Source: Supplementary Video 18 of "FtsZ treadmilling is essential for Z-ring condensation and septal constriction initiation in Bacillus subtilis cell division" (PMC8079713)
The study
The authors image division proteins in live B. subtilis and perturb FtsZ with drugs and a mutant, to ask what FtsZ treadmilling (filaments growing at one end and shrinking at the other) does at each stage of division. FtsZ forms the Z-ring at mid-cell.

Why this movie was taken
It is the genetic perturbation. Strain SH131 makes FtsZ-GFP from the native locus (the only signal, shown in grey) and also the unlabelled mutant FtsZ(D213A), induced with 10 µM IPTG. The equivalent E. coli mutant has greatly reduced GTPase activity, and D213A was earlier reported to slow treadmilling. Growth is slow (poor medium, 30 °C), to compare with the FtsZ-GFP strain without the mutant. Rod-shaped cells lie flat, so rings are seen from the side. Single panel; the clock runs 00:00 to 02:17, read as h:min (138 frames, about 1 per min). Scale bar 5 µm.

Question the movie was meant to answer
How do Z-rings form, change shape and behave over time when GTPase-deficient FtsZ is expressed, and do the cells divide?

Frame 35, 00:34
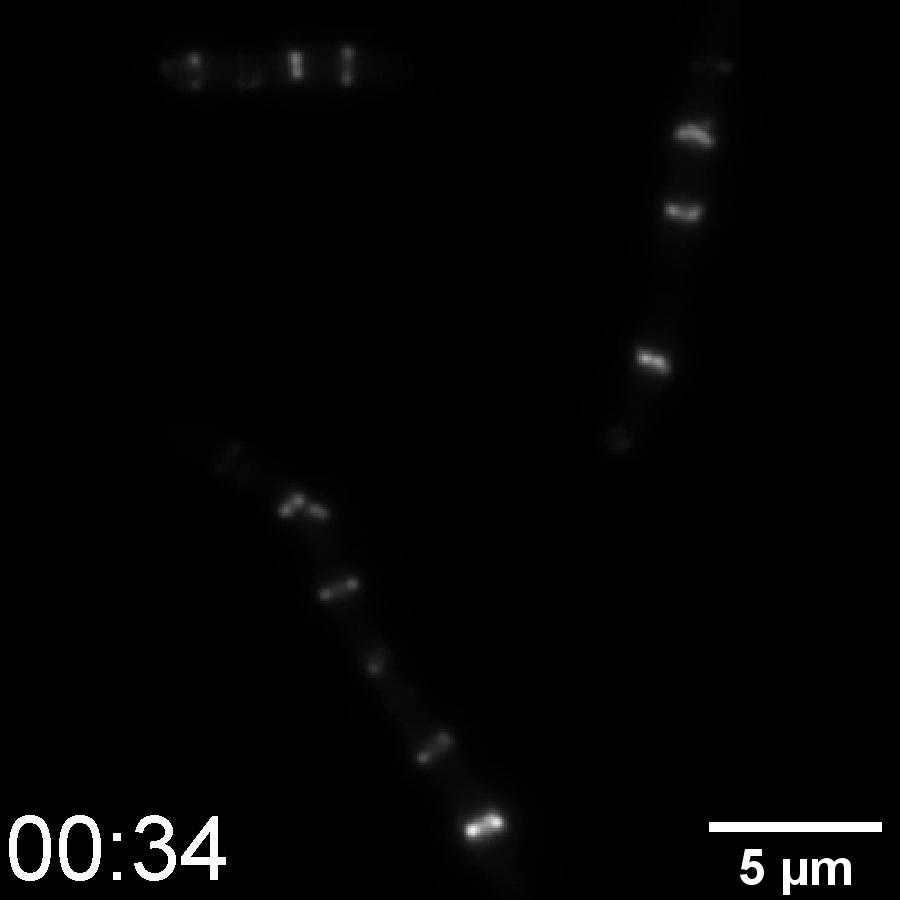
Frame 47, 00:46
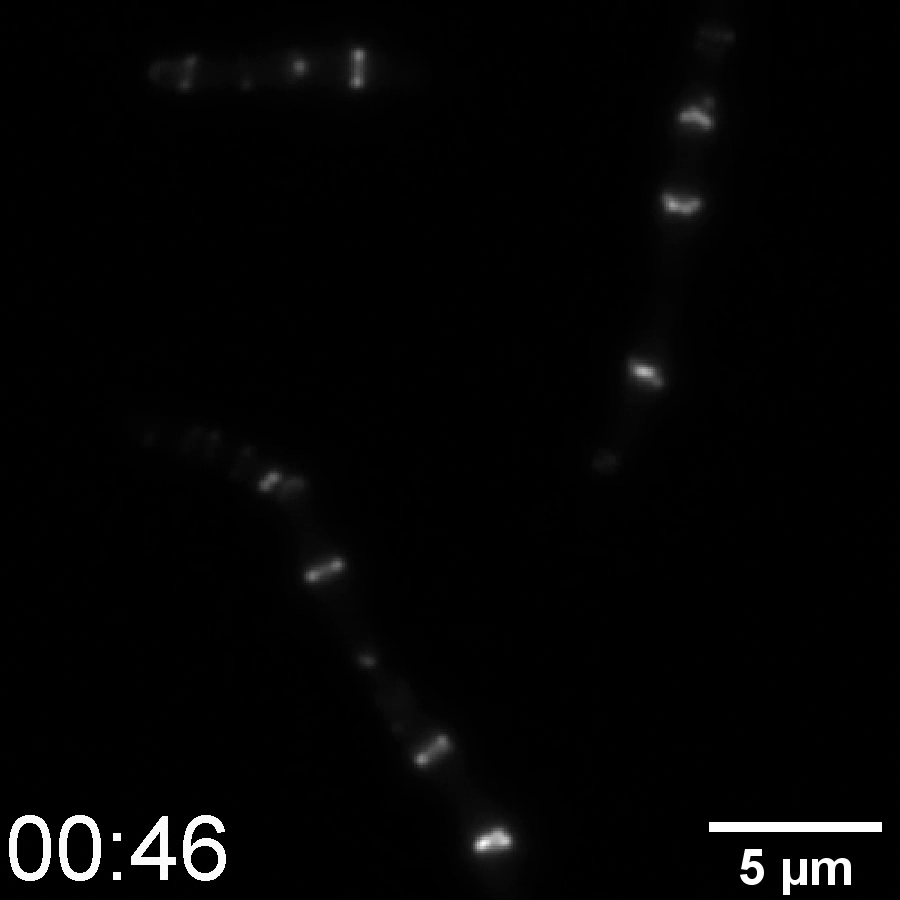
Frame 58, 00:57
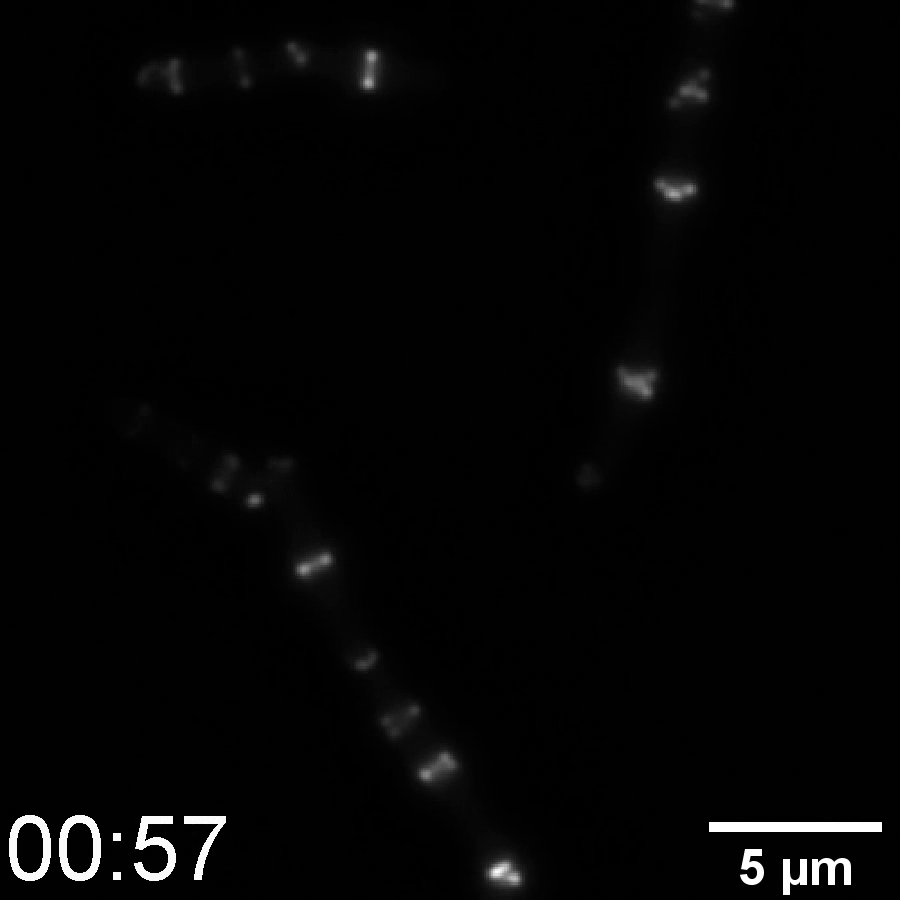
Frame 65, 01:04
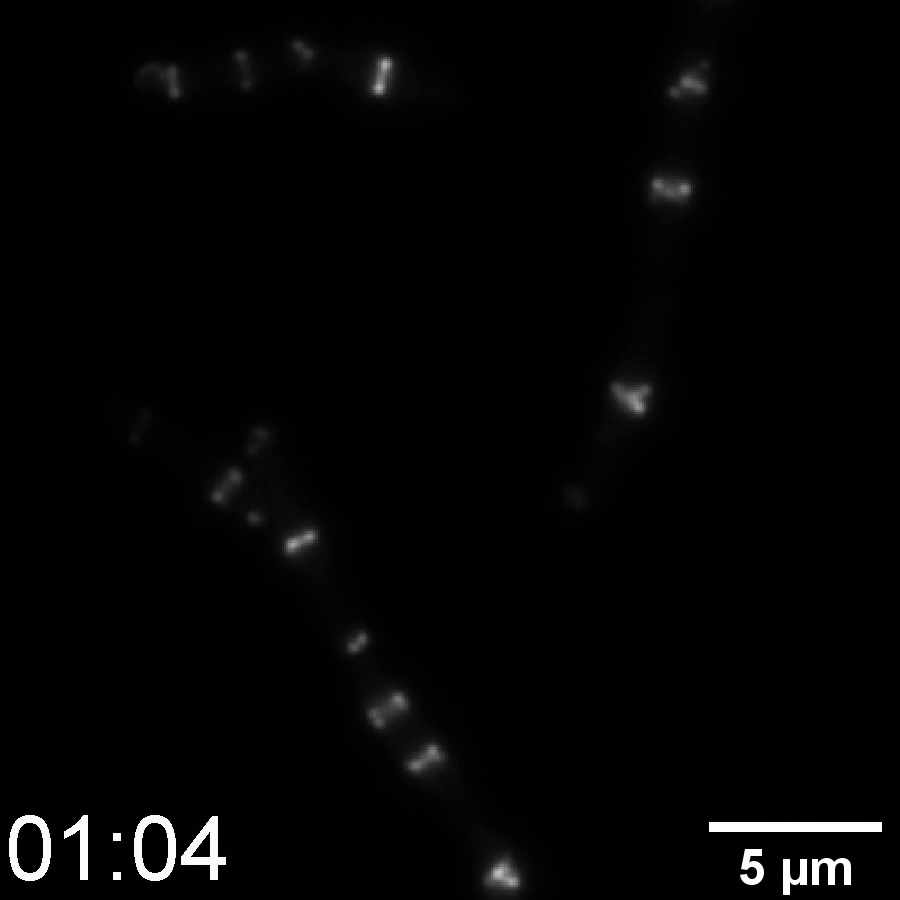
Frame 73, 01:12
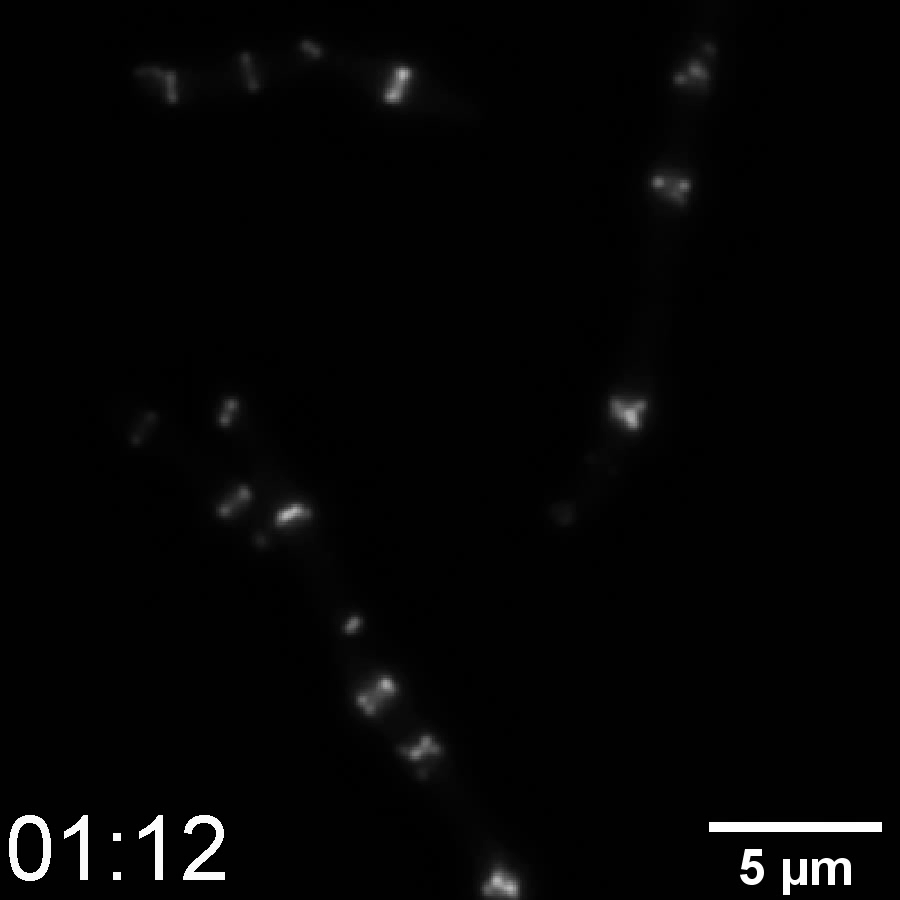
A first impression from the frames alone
Rings condense into crisp bars, hold for roughly 40-45 min, then lose order: late decondensation rather than failed condensation. Seen: the X and triangular rings appear as two-ended bars at about 00:27-00:31, stay compact, then bow or splay at about 01:10-01:22. The outer-cell ring tightens at about 00:58-01:04, stays a clean bar to about 01:40, gains small satellites on both sides of the bar (01:49-01:57), then breaks into a zig-zag of spots (02:01-02:17). Note 15 treats this last cluster as a younger ring of the neighbouring cell, but tracing it back through 01:18-01:50 makes it the outer cell's ring. The Y ring is also compact until about 00:50. Late-forming rings are crisp while old ones are splayed, so ring age fits better than movie time. Inference: slow turnover lets axial strays accumulate, or continuing wall growth and septal rearrangement pull apart filaments that cannot be re-sorted. Treadmilling may be needed to maintain a condensed ring, not only to make one. The upper-left bright ring is a counterexample: it bows but stays compact.

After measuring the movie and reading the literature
Some mutant division rings tighten, then fray
In one movie of bacteria making a slow-turnover form of the division protein FtsZ, seven tracked division rings first became tight bands and later widened or frayed, usually but not always after the ring had begun to narrow; why they fray was not tested.

First, what is missing. Cause needs a membrane marker, 3D imaging, an uninduced SH131 control and more mutant movies; none is available. The one test I could still run, equal cut-offs for narrowing and thickening, weakened my first reading.

What is seen: of 14 tracked rings in this D213A movie, seven became tight two-ended bars and later thickened. Five (T, X, O, Y, R2) went from plateaus of 252-308 nm to 454-597 nm and took X, Y, triangular or zig-zag shapes; UL2 and B widened only modestly, and UL2 re-tightened. UL and L1-L4 stayed compact; M and R1 were never well condensed. Crisp and frayed rings share the same frames, so focus and display scaling are excluded. The reader's tracing of O holds, apart from four minutes that rest on hand anchors.

The reader read this as ageing of an idle ring. The rings are mostly not idle. Long-axis shrinkage preceded thickening in 5 to 7 of 7 rings, depending on the cut-off. Against this, X starts to thicken just before it narrows by 10%, R1 and M mostly thicken first, R2 and UL2 narrow little, and UL narrows without fraying. Over ten rings, narrowing came first in six or seven at equal 10-20% cut-offs. Age is not excluded: T, X, O and UL2 all frayed after about 48-55 minutes. Two un-narrowed rings, L1 and L2, were still crisp at 52-54 minutes, which favours division stage, but only just.

In three closures of FtsZ-GFP cells without the mutant, rings stayed about 205-260 nm thick until nearly shut, then frayed briefly and lost at least half of their peak signal in roughly ten minutes. Mutant rings frayed while wider and kept 0.86-1.55 of their integrated signal. One PC19-arrested ring stayed tight for an hour while narrowing, but PC19 also stabilises filaments.

My preferred reading, at about even odds, is fraying during constriction. FtsZ left after closure and age-driven loosening both remain possible. That slow-turnover filaments fail to be cleared or re-sorted is inference; the construct also induces FtsA.

The paper reports failed condensation, thick constricting rings, aberrant shapes and invagination beneath them, slower treadmilling and constriction, and rare late thick points in wild type. In what I read it does not describe condensed rings later fraying. The nearest outside result is FtsZ splitting as spirals from formed rings in a noc mutant. What is left as new is modest: the order of events in seven rings of one movie.

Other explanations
1. Age-driven loosening because treadmilling maintains condensation (first reader). About 20%. For: similar hold time in T, X, O, UL2; R1, M and X's early rise are not explained by narrowing. Against: L1 and L2 crisp at 52-54 min (only just past that age, 2 rings); UL compact; M disordered from the start. One PC19-arrested ring in Video 15 stayed about 200 nm thick for 60 min while narrowing; weak, since PC19 also stabilises filaments.
2. Septum already closed, stable FtsZ left on new poles. About 17%. For: wild-type bow-tie at closure; new rings L1-L4 nearby from about 83-99 min. Against: long axis at minimum still 0.57-0.80 of maximum; signal is kept. Cannot be excluded without a membrane dye.
3. Neighbouring new rings, overlapping cells, or tilt. About 9%. For: T and O slide past each other, and T and M have neighbours late. Against: X, Y and R2 have no adjacent cell; a tilted planar ring gives at most an ellipse.
4. Extra FtsA (the construct is inducible ftsAZ(D213A)) or imaging stress as sole cause. About 4%. FtsA not separable here; crisp late rings speak against general stress.

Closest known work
NEAREST: PMC8079713 (source; passages and figures opened). Same strain, aberrant shapes and thick constricting rings. Left as new: the order within one ring, tight band then fraying, in 7 rings of one movie.
PMC7858058 (Yu 2021, passages opened): in a noc mutant FtsZ splits from a condensed ring as decondensed spirals during cytokinesis. Same: late loss of order from a formed ring. Differs: migrates to the next midcell; linked to low ZapA.
PMC7078482 (Yu 2020, passages opened): FtsZ stays briefly at new poles, indefinitely without MinD. Same: uncleared FtsZ. Differs: no GTPase mutant, no fraying ring.
PMC5108771 (passages opened): rings disassemble after long depletion of late division proteins; different cause and time scale.
PMC10994842 (passages opened): nothing on D213A ring shape in the passages returned.
PMC8085161 was requested but not available: an unread gap, so novelty is judged without it.

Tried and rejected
- 'Narrowing first in 7 of 7': withdrawn as stated. It used unequal cut-offs and left out R1 and M; equal cut-offs give 5-7 of 7, and 6-7 of 10 at 10-20%.
- Focus, bleaching, scaling: rejected; crisp and frayed rings share frames.
- Movie or induction time as sole driver: disfavoured; late rings L1-L4 crisp.
- Age as sole driver: weakened by L1, L2 and UL, not refuted.
- Call-11 tracks of Y, R1 and R2 before frame 28 were faulty and re-seeded; call-16 early values discarded.
- Video 15 tracker also caught the scale-bar label and weak spots; only the four bright rings were used.
- Video 19 circled ring too faint to judge.
- Membrane closure from cytoplasmic signal: not attempted, background 0-1 grey levels.
- One floor in a check gives transient early narrowing for L1 and L4 and an early thickness for L3, when those rings were faint.

